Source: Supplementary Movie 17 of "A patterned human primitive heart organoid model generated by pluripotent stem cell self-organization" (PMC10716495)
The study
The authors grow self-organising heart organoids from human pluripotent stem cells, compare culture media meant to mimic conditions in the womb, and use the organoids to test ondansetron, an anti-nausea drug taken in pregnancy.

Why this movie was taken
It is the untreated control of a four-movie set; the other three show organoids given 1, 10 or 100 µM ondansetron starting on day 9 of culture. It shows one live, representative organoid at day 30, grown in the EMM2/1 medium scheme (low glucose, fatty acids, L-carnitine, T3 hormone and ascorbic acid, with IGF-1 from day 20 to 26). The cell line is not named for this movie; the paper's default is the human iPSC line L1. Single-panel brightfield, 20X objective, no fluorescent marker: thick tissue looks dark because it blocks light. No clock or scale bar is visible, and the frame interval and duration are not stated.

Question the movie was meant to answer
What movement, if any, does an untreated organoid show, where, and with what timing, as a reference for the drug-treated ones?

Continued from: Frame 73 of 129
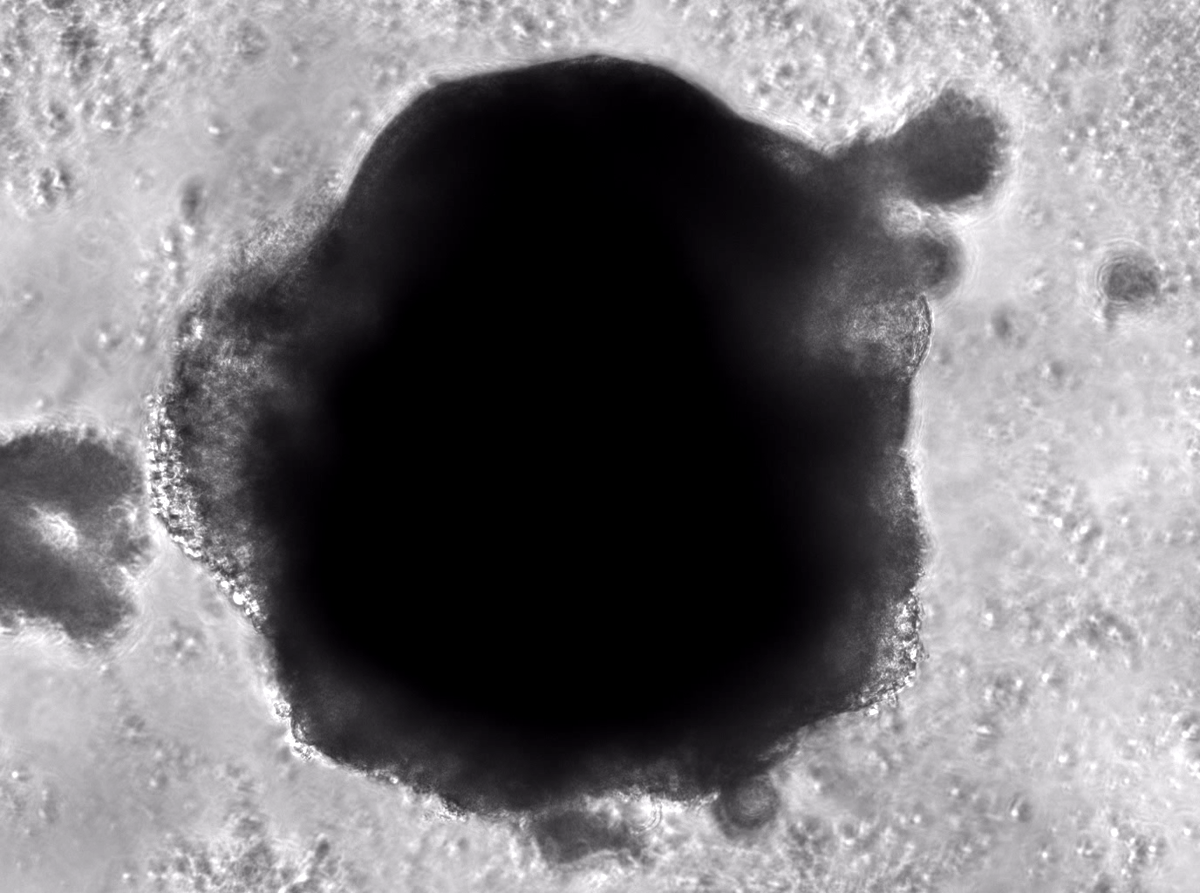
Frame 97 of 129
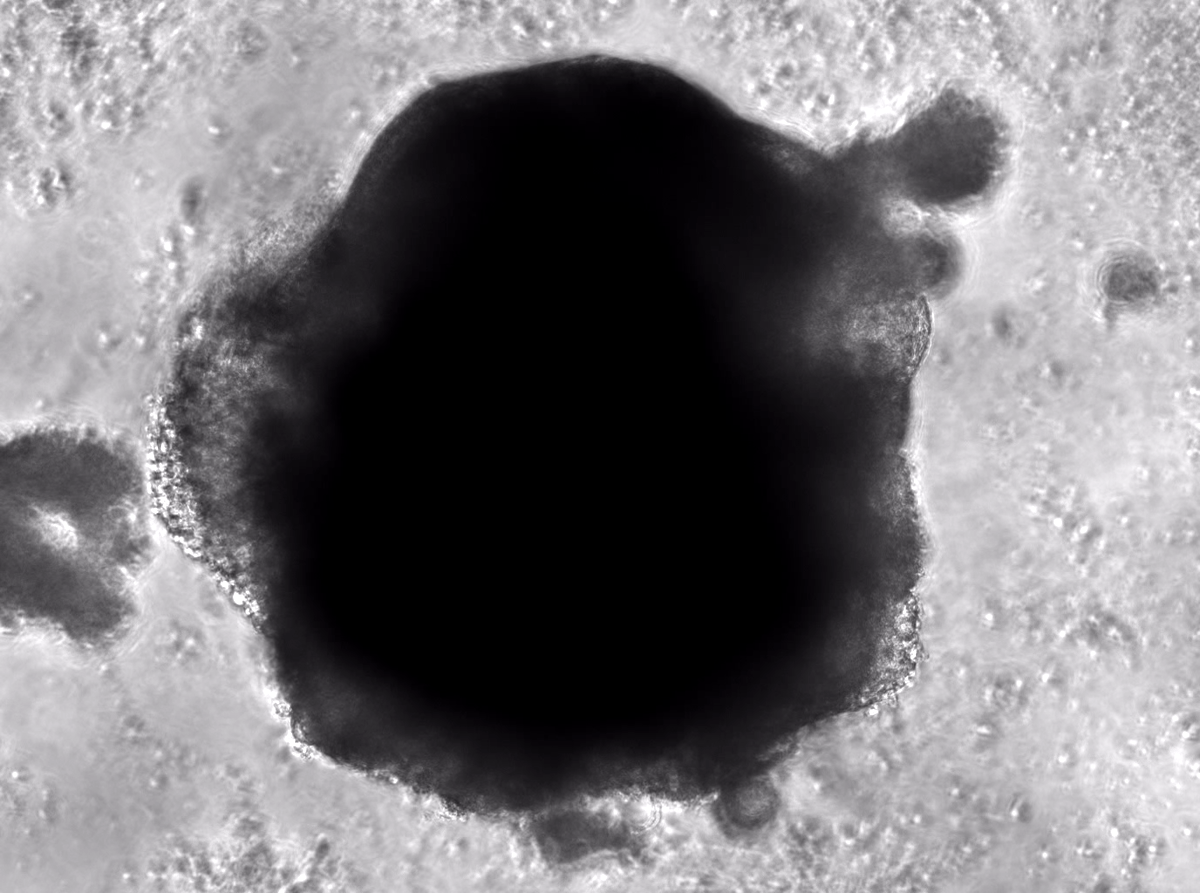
The organoid beats twice, keeping its rhythm and returning each time to the same resting shape, so its pacemaking and contractile tissue look stable. The granular flank beside the neighbouring fragment is pulled away from the cap at frame 75, more than half recoiled at 76 and nearly back by 78. It is at rest at frame 85, moving at 86 and fully displaced at 87. It is blurred in rapid recoil at frame 88, largely back by 89, and shows almost no further movement from about 91 through 97.

Peaks have now fallen at frames 3, 15, 27, 39, 51, 63, 75 and 87, each 12 frames apart, with no skipped beat. This supports one dominant pacemaking region, and the size of the twitch has not declined.

Relaxation appears to have a fast start and a slow tail. Rapid loss of active force, as calcium falls and cross-bridges detach, probably gives the first phase, and viscous tissue settling the second. The flank, cap and buds match frame 73, with no visible contracture or loss of recoil, but a surface trace cannot reveal action-potential duration.

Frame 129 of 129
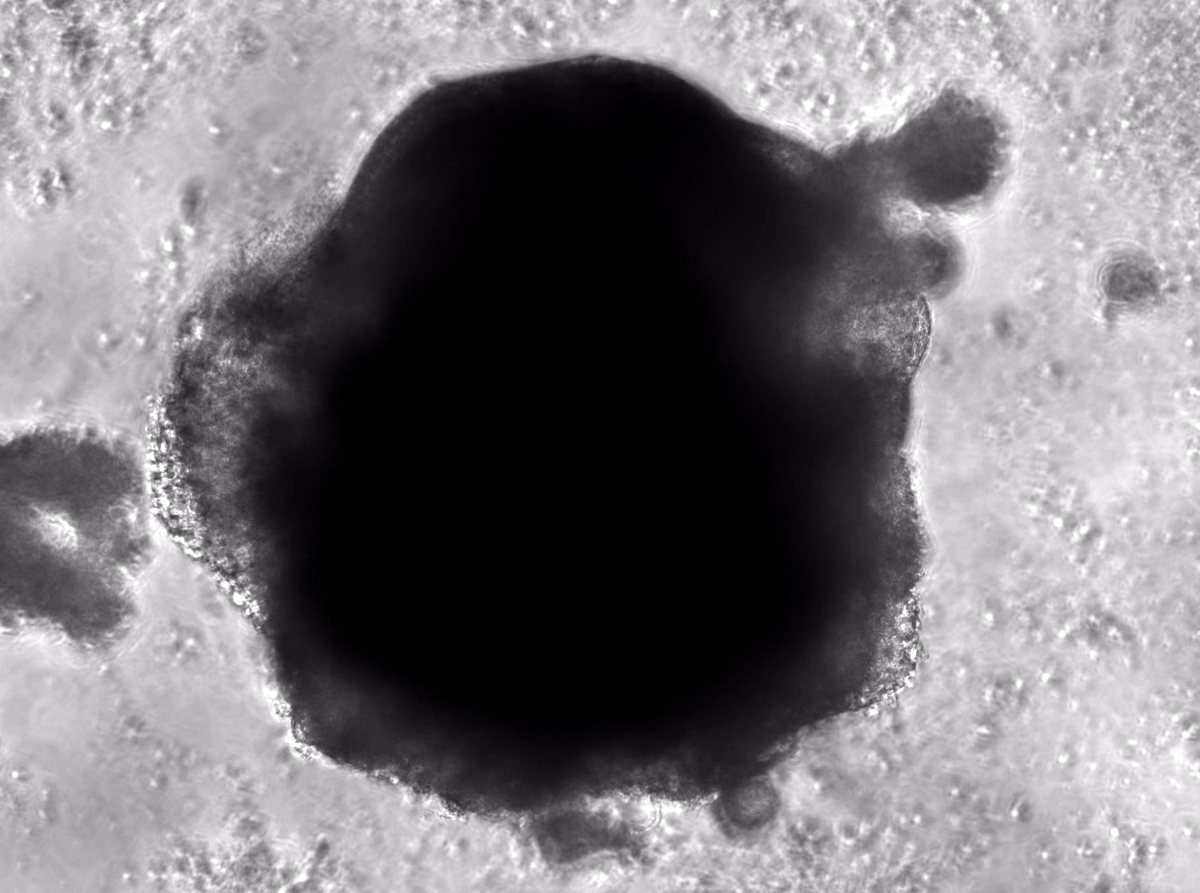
The organoid ends as it began, beating three more times on schedule and relaxing fully after each. The granular flank beside the neighbouring fragment is pulled inward and away from the cap at frames 98–99, again at 110–111 and again at 122–123, resting in between. After the last beat it is well over halfway back by frame 125 and close to its resting position from 127 to 129. Activation again outpaces the tail of relaxation, along the same route.

These beats peak at frames 99, 111 and 123, completing eleven beats spaced 12 frames apart with none skipped, which favours one dominant pacemaking region.

The resting flank, cap and buds match frame 97, and the last twitch is as large as the early ones, so no contracture or visible fatigue has developed. The untreated reference is thus a brief, coordinated twitch of most of the margin, largest at one flank, followed by a longer rest. In each beat the opposite flank moves about half as far and draws together around its waist, the cap dips inward slightly and the base is pushed outward. The cap's small movement does not prove non-muscular tissue, and neither beats per minute nor repolarisation time can be read here.

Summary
The organoid behaves as a spontaneously paced, coupled muscle. It twitches, relaxes to the same shape and rests before the next beat. In cardiac tissue generally, pacemaker-like cells reach threshold, gap junctions spread the action potential, and calcium release drives sarcomere shortening. Calcium clearance and elastic recoil then restore length. Those steps are inferred here, because only tissue movement is visible.

The flank beside the neighbouring fragment shows eleven beats, peaking at frames 3, 15, 27, 39, 51, 63, 75, 87, 99, 111 and 123, with none skipped. The average interval is 12.0 frames, and single intervals differ from it by no more than about half a frame. Displacement arises within one or two frames, then mostly reverses over two or three and settles slowly. Twitch size shows no downward trend, and resting frames 1, 7, 38, 73 and 129 match closely, so the tissue shows no fatigue, contracture or remodelling.

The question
The untreated organoid beats rhythmically, and most of its margin takes part. The movement is largest on the granular flank beside the neighbouring fragment, which slides along the margin away from the smooth cap and slightly inward, by about 1% of the organoid's width. The opposite flank moves about half as far: its upper part slides away from the cap and its lower part toward it, so the tissue draws together at the waist between them. The cap dips inward by about a quarter as much as the leading flank, and the base is pushed outward. All these parts start within about one frame of each other. Beats recur every 12 frames, with more than half of each cycle spent at or near rest; frames 2–7, 26–31, 49–55 and 121–127 show individual beats. The movie answers clearly where movement occurs and that it is regular. It answers timing only partly: without a frame interval, beats per minute are unknown, and one organoid cannot define normal variation or repolarisation time.

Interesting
First, different parts of the margin move in different directions. Both flanks and the cap shift toward the base, the low opposite flank moves the other way, and the base bulges outward. Shortening beneath the flanks could displace nearly incompressible tissue toward the base, though rocking of the whole organoid may contribute. The pattern recurs in every beat; its cause is uncertain. Calcium imaging, followed by troponin staining and stiffness mapping of the same organoid, would locate the active muscle.

Second, the tissue recoils quickly and then settles slowly, and the lower part of the leading flank is held about a frame longer than the cap. Falling active force may give the fast phase, and slow calcium clearance or viscous stromal tissue the tail. I am fairly sure of the shape, but not of the mechanism. High-speed imaging of calcium and motion together, before and after a myosin inhibitor such as blebbistatin, would show whether calcium clears before the tissue settles.

Third, the rhythm is very steady: estimated intervals vary by about 2–3%. That remainder could be genuine pacemaker variability or uneven frame timing, and confidence is low. Longer, faster recordings with voltage dye could measure it and locate the leading site, and the funny-current blocker ivabradine could test that current's role.

